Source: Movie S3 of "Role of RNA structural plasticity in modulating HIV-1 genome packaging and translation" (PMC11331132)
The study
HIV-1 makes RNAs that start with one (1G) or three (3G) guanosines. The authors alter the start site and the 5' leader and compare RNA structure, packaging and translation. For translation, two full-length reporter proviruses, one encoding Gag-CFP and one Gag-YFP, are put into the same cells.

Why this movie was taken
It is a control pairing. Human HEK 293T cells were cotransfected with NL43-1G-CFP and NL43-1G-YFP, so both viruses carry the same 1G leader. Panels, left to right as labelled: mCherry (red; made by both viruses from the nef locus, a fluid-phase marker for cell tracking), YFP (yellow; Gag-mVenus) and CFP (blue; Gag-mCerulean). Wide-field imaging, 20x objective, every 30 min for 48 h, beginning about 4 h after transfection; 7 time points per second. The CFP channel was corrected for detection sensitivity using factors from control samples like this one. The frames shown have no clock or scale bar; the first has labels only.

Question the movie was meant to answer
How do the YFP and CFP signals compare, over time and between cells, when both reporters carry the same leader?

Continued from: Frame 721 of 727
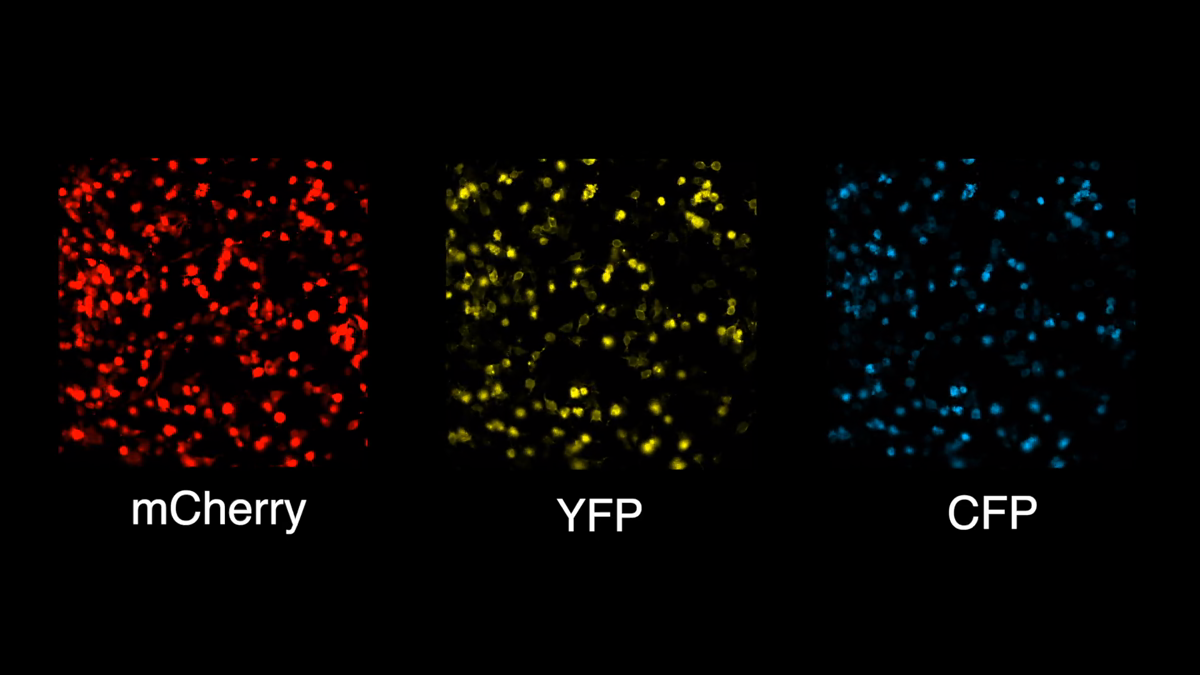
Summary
Times below are estimates: 97 half-hourly images spread over 727 frames, plus the 4 h before imaging began. In HIV-1, spliced RNAs supply Tat, Rev and Nef first; Rev then exports the unspliced RNA that encodes Gag. The HEK 293T cells behaved broadly as this order predicts. mCherry first appeared about 14.5 h after transfection. By about 18 h (frame 211), roughly a dozen cells expressed it; two showed clear Gag and most of the others faint Gag. By about 24 h (frame 301), about 75 cells had mCherry and the earlier expressers carried strong Gag-mVenus. Between about 24 and 36 h (frames 301–481), Gag-mVenus and Gag-mCerulean spread to many cells, including some that previously had mCherry with little Gag. From about 25 h, producers also began dying or detaching, while new ones kept appearing. By about 52 h (frame 721), more than 200 cells expressed mCherry but individual producers were still turning over. Cytotoxicity is likely, although transfection stress, light damage, detachment and focus changes could contribute. The movie does not directly show splicing, RNA export, packaging or virus assembly.

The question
Over time, both Gags become visible in the same cells within about an hour of each other in most early expressers and rise together. Between cells, their brightness ranks almost identically (rank correlation about 0.90 at 24 h and 0.97 from 30 h on), as expected from identical 1G leaders. Gag-mCerulean is the dimmer reporter, but the gap narrows: its typical cell ratio to Gag-mVenus rises from about 0.5 at 24 to 30 h to about 0.7 at 52 h. A shared offset that drifts is more likely optical than translational; slower mCerulean maturation, mVenus bleaching or display scaling could each produce it. At the end, half the cells lie between about 0.6 and 0.8, and neighbouring chain cells with similar Gag-mVenus held ratios near 1.0 and 0.65 for hours, probably from unequal plasmid uptake. In the companion movies the field-wide ratio is about 2.1 when the 3G leader drives CFP and 0.2 to 0.35 when it drives YFP, bracketing the 0.5 to 0.74 seen here. If their displays are scaled alike, the leader effect is larger than the offset in this control. Saturation and display scaling still prevent a claim of exactly equal output.

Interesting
1. Gag lags mCherry. Gag-mVenus became visible 0.5 to 2 h after mCherry in early expressers, and at matched mCherry, cells that had expressed for 3 to 7 h held nearly twice the Gag-mVenus of cells younger than 3 h. A Rev threshold could explain this, but so could protein lifetime, maturation and detection. Confidence is moderate for the lag and low for its cause. Test with calibrated single-cell onset times, Rev titration and a Rev-independent Gag reporter.

2. Recruitment beyond 40 h. Dim cells continued brightening late. They may have low plasmid doses, slow Tat feedback or delayed nuclear entry of plasmid, perhaps at mitosis. Viral spread is unlikely because 293T cells normally lack CD4. Confidence is high for late brightening and low for mechanism. Test by varying plasmid dose, supplying Tat, tracking divisions and blocking entry.

3. Dying cells lose mCherry before Gag. In many abrupt losses, especially before about 35 h, mCherry fell away within 30 min while Gag-mVenus, often about half, stayed as a blurred body for one to several hours. Other cells left all channels at once. The first pattern suggests membrane rupture that releases soluble mCherry but retains assembled or membrane-bound Gag; the second suggests detachment. Some producers had expressed for many hours beforehand: the first cell to switch on lasted about 18 h. Gag-mCerulean fell more than Gag-mVenus at rupture, so dead bodies lower the apparent CFP/YFP ratio and should be excluded using mCherry. Confidence is high for the sequence, moderate for rupture and low for viral causation. Test with membrane-integrity and caspase dyes, an assembly-defective Gag, Vpr or protease mutants, and fluorophore-only and reduced-light controls.

